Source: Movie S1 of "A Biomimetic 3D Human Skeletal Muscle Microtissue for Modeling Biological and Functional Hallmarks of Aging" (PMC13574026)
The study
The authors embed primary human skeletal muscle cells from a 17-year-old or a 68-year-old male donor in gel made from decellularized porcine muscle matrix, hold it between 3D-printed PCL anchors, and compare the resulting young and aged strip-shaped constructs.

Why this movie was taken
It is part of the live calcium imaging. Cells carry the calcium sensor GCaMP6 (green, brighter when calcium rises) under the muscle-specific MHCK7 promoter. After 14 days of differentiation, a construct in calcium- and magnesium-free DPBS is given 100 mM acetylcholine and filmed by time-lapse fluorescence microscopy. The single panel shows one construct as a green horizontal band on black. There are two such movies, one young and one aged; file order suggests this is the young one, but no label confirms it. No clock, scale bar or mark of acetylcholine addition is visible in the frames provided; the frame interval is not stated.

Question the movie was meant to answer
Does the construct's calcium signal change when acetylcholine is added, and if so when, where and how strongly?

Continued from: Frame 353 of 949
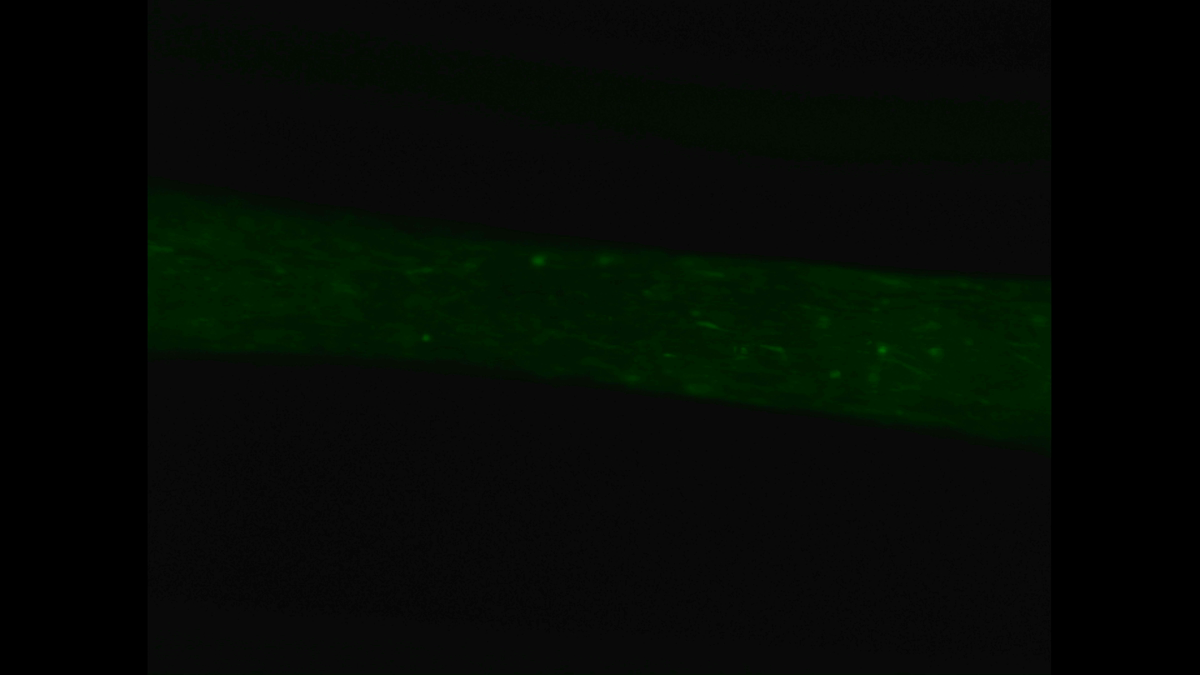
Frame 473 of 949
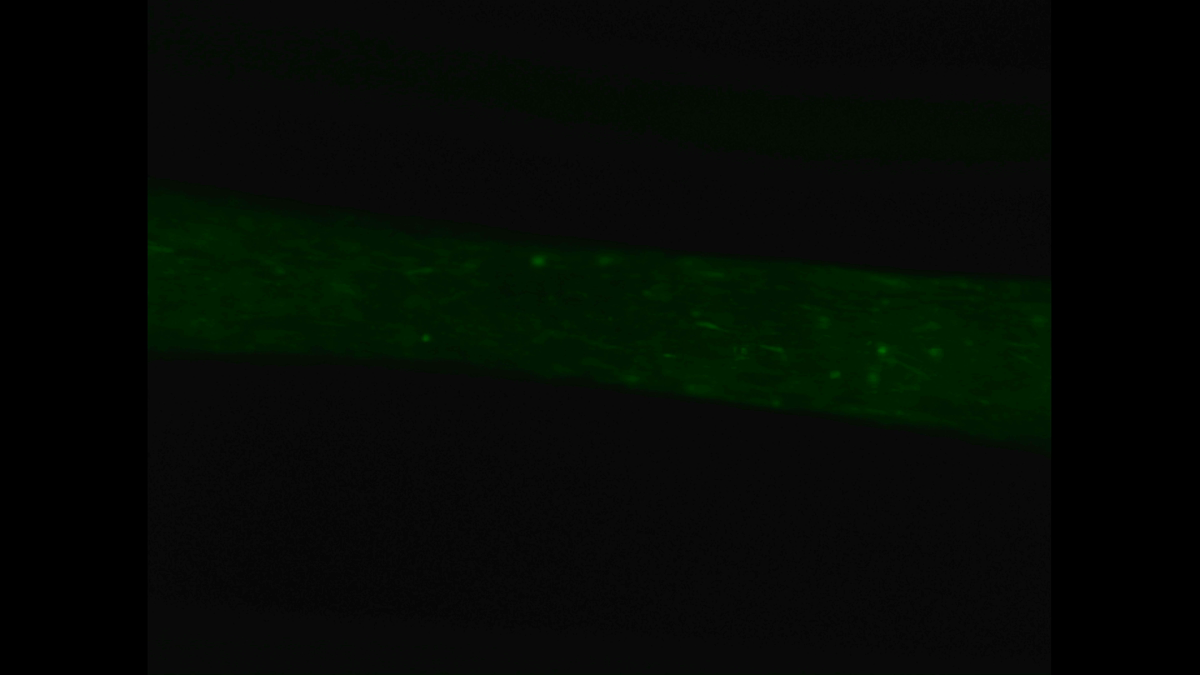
The small cell near the strip's edge has cleared its calcium and then raised it again, so it is cycling between release and recovery. Its GCaMP6 signal drops sharply between frames 353 and 373, stays low through 433, and is bright again at 453 and 473. This weakens the suggestion of sustained release or slow clearance: the cell can restore low calcium, probably through SERCA, and keeps enough stored calcium for a second release despite the calcium-free bath. Repetition also argues against irreversible overload. The small cell between the main cluster and the opposite edge cycles too, recovering by about 400 and falling again by 453.

A short, elongated cell far from the main cluster also fires: its streak brightens by about a third from 399 to 411 and decays to near its starting level by about 433. This is the same event already seen at the end of the title. By 453 a rounded cell in the main cluster has risen and holds its level, and by 473 a second tiny spot appears along the first cell's edge. Most myotubes stay near baseline and the strip does not shorten, so activity remains confined to isolated cells. Spontaneous oscillation and acetylcholine-driven release remain equally possible.

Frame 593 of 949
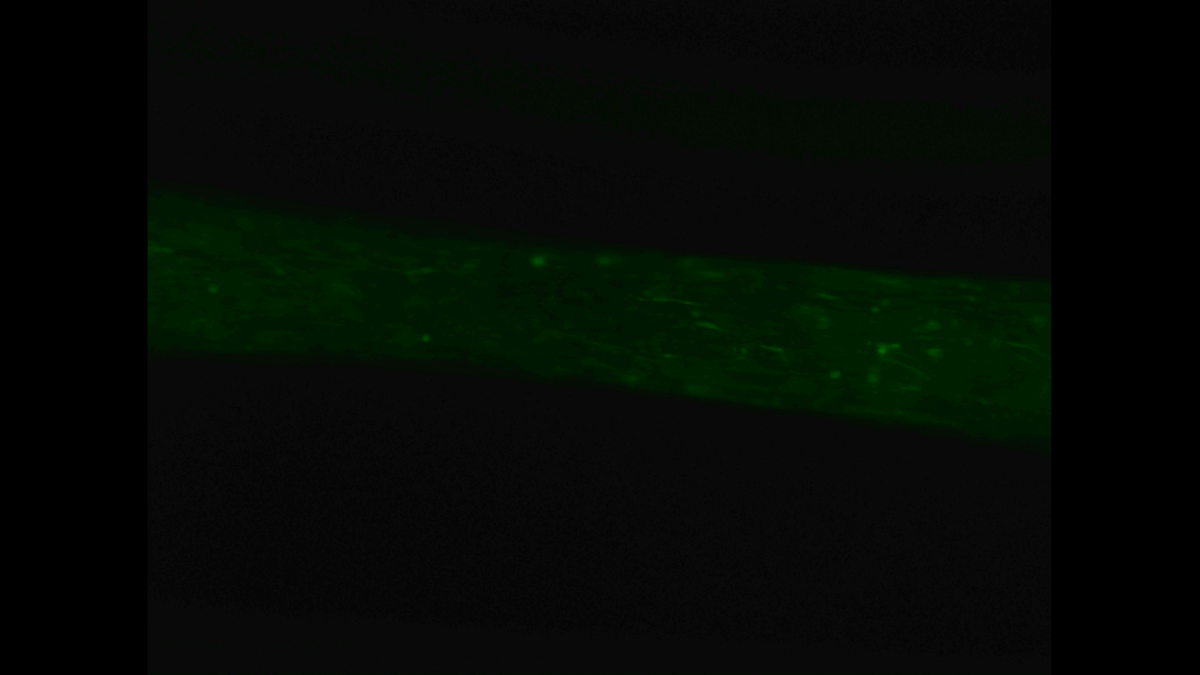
More of the aged construct's muscle cells are now raising calcium, each on its own schedule, although they still cover only about 1.5% of the strip. The small cell near the edge falls again between frames 493 and 513, begins to recover by 553 and is bright at 593. A third release makes true cycling more convincing, probably through repeated emptying and SERCA refilling of its stores. The tiny spot farther along that edge fades slowly over about 100 frames, so its calcium is cleared gradually.

Elongated, myotube-like cells now join in number. A short process beside the brightest rounded cell lights up by 513, weakens at 553 and returns, while that cell itself gains a little. A thin streak mid-strip rises from about 533 and is clearly brighter by 593. A broader, blurred patch nearby, probably a deeper cell, rises by 533, peaks near 553–573 and then fades. A new spot appears toward the opposite end from about 533.

This scattered recruitment could reflect uneven acetylcholine arrival or excitability, but spontaneous release remains possible. There is still no tissue-wide wave or visible shortening, so these cells are not acting as one coupled unit.

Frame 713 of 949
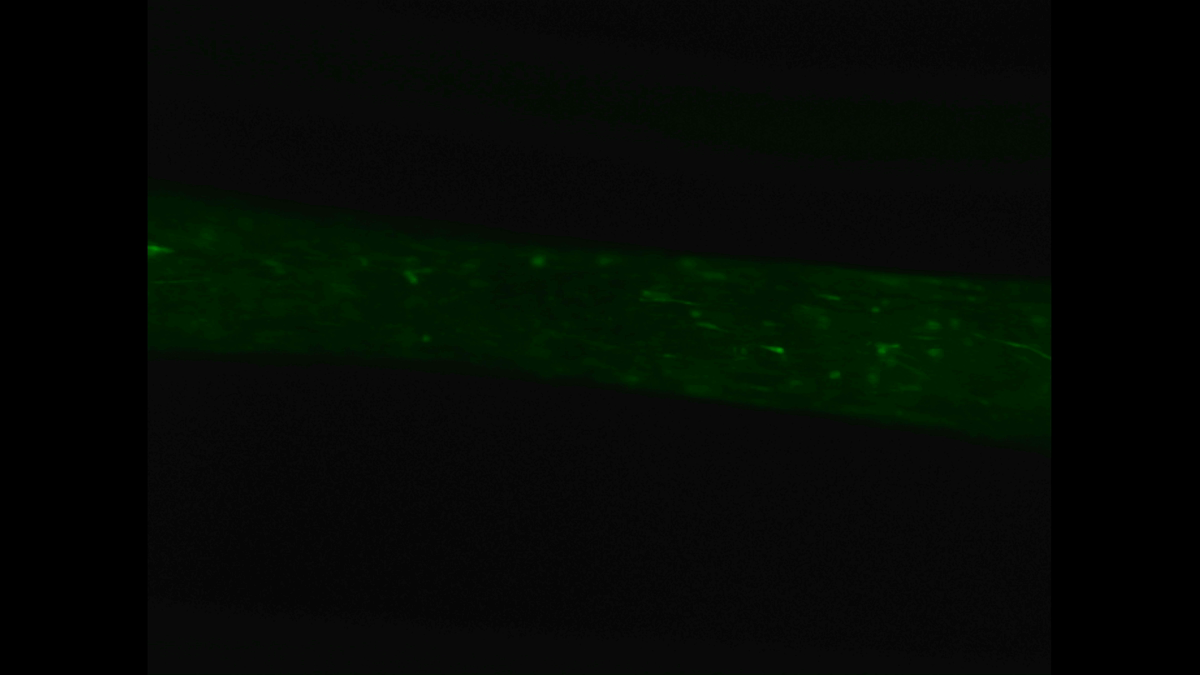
Calcium activity in the aged construct is spreading among elongated, myotube-like cells, which release it one after another rather than together; the active share of the strip grows from about 1.5% to nearly 4%. At the end away from the main cluster, a tapered cell starts to rise by frame 613 and climbs steadily to 713. A thin process beside it appears by 633–653. At the opposite end, signal extends along a long, thin process by 613–633 and largely persists, as if release involves much of one fibre. Mid-strip streaks strengthen later, one markedly between 673 and 713, and a short cell nearer the first end lights up only by 713.

These slow, lasting rises suggest that release outpaces SERCA uptake, or repeated transients too close together to resolve; GCaMP6 saturation could add to the plateau. The brightest rounded cell also gains slightly, while the spot that appeared near 533 fades, so recovery continues elsewhere. The growing number of responders could reflect gradual acetylcholine arrival. Yet in the companion young movie the cells respond within about 10 frames of the label, so slow diffusion alone would be a surprising cause of a delay this long. Weaker excitability, or slow stress from the dose or bath, remain alternatives. Many neighbours stay dim, and the strip does not visibly shorten.

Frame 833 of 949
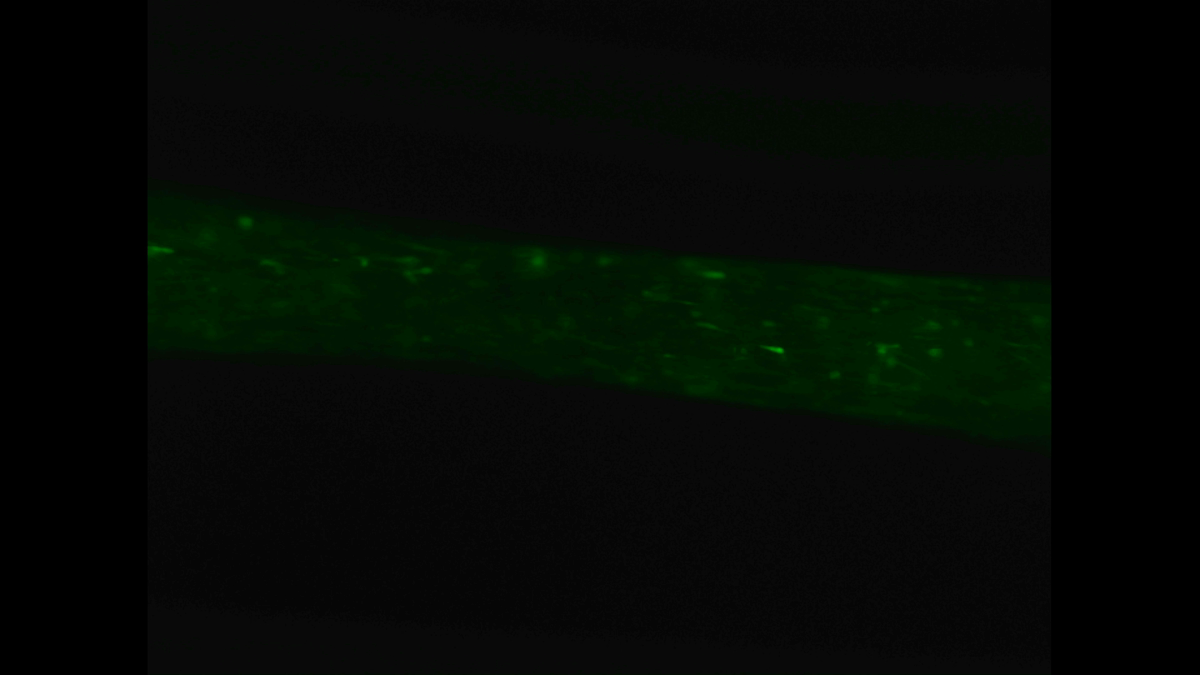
The aged construct's muscle cells keep taking turns: new cells release calcium while earlier responders recover. The long, thin process at the end near the main cluster loses most of its signal by frame 773, so its rise was a long but reversible transient. SERCA probably refilled its stores once release slowed, perhaps as its receptors desensitized.

Toward the opposite end, a small rounded cell brightens by 733, and another near the edge rises from about 773 and stays bright. The short cell that lit up by 713 dims while two adjoining streaks strengthen from about 773. Local spread through one branched myotube or between coupled immature cells could explain this, but so could separate responses. A mid-strip streak also rises, while a cell at the nearby edge gains a diffuse halo by 813, perhaps from a deeper neighbour or out-of-focus light.

This turnover shows functional release and clearance, but still no synchronized response or visible shortening. Acetylcholine may be driving it, though spontaneous cycling remains possible.

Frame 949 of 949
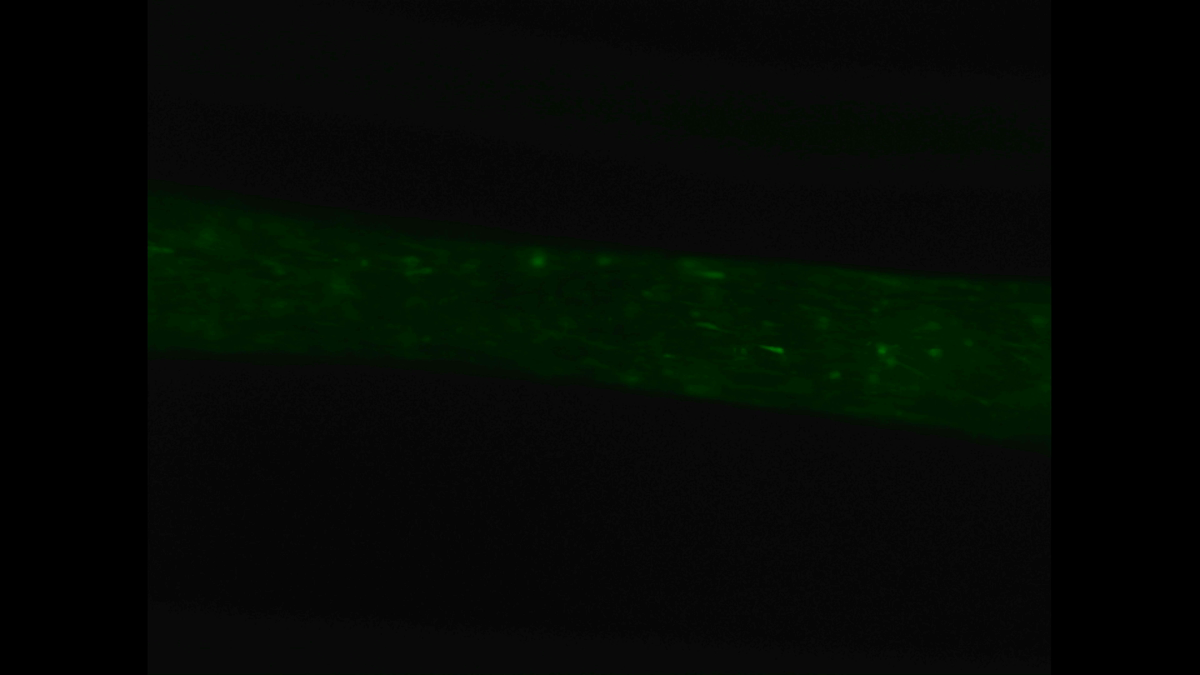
Recovery now outweighs new release in the aged construct: the active share of the strip, which peaked at nearly 5% around frame 817, falls below 3% by 937, and few cells start a new rise. Toward the end away from the main cluster, the rounded cell near the edge fades gradually from frame 833 until it is barely visible by 930, and the tapered cell, active since about 613, dims by the end. The small cells and streaks between them also weaken, as does a thin mid-strip streak. SERCA probably reclaims this calcium as receptors desensitize, but store depletion in calcium-free DPBS, or some bleaching, could add to the decline.

Recovery is not uniform: a faint, diffuse patch near the fading cells rises by 872–891 and persists, and the main cluster's brightest cells stay lit though slightly dimmer. Bleaching alone would not produce that mix.

Overall, individual aged muscle cells release and clear calcium on separate schedules, with no synchronous wave or visible shortening. The young construct instead responds across much of its length soon after the same label and then settles. That contrast fits weaker or slower acetylcholine responsiveness here, but with one movie of each age, unknown frame intervals and no untreated recording, neither causation nor an ageing defect is established.

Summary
In skeletal muscle generally, acetylcholine depolarizes the membrane, Cav1.1 opens ryanodine receptors, and SERCA returns the released calcium to the sarcoplasmic reticulum. GCaMP6 reports this in cells that have entered the muscle programme. The title identifies the construct as aged. No clock is shown, so times are frame numbers. The footage under the title (1–157) is the same recording as frames 257–411, replayed, so it is not a pre-acetylcholine baseline.

Under the acetylcholine label (161–231) the footage is live, yet the tissue stays quiet apart from one slowly cycling small cell. A small edge cell then raised calcium by 293, cleared it by 373, released again by 453 and was bright once more at 593. A short elongated cell fired once at about 400–430. From about 513, more elongated, myotube-like cells joined in, and the active share of the strip grew from about 1.5% at 600 to nearly 5% at 817. Many rises were slow and long-lasting, and each cell kept its own schedule. By 949 many responders had faded, probably through SERCA uptake, receptor desensitization or partial store depletion, while a few stayed bright. No tissue-wide wave or visible shortening appeared.

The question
Partly. Calcium does change after the acetylcholine label, clearly from 273–293, more widely from 513, and most at about 800–820. The changes are local: single rounded cells near the edges, aligned streaks mid-strip, and processes toward both ends. They are clear in individual cells but weak for the strip as a whole. The companion young movie shows what a prompt response looks like: under the same label its cells light up within about 10 frames, roughly 40% of the tissue is visibly brighter at the peak near frame 201, and most of that is gone by about 290. In other engineered human muscle, acetylcholine-evoked calcium release is reduced by tubocurarine (PMC4337710). The aged response is therefore later, sparser and less synchronized by frame count. The movie does not establish that acetylcholine caused it: there is no true pre-drug baseline, vehicle control or known frame interval. One construct of each age cannot show an ageing effect.

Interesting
1. One small edge cell releases calcium repeatedly (bright at 293–353, 453–473 and 593) in a calcium-free bath. This suggests that its stores recycle calcium. I am confident of the cycling, less so of the mechanism. Test with SERCA block, ryanodine or IP3 receptor inhibitors, and a nicotinic blocker.

2. Two mid-strip streaks are still brighter at 949 than at 233 or 593, though past their peaks near 800–860, while the long process active at 613–713 has returned to its starting level. Sustained release, slow SERCA uptake or damage could slow recovery in those myotubes. I am fairly confident of the contrast, unsure of the cause. Test by longer recording with washout, a ratiometric sensor and a viability dye.

3. The aged cells are silent for the 70 labelled frames in which the young construct reaches its peak and starts to decline, then are recruited hundreds of frames later. Fewer receptors, weaker coupling or late drug arrival could explain the silence, and slow stress from the dose or bath could explain the late rises. I am confident of the contrast in frames, not of its cause. Test with timestamped raw recordings, several donors, tubocurarine, a vehicle and an osmotic control, and caffeine to check stores.

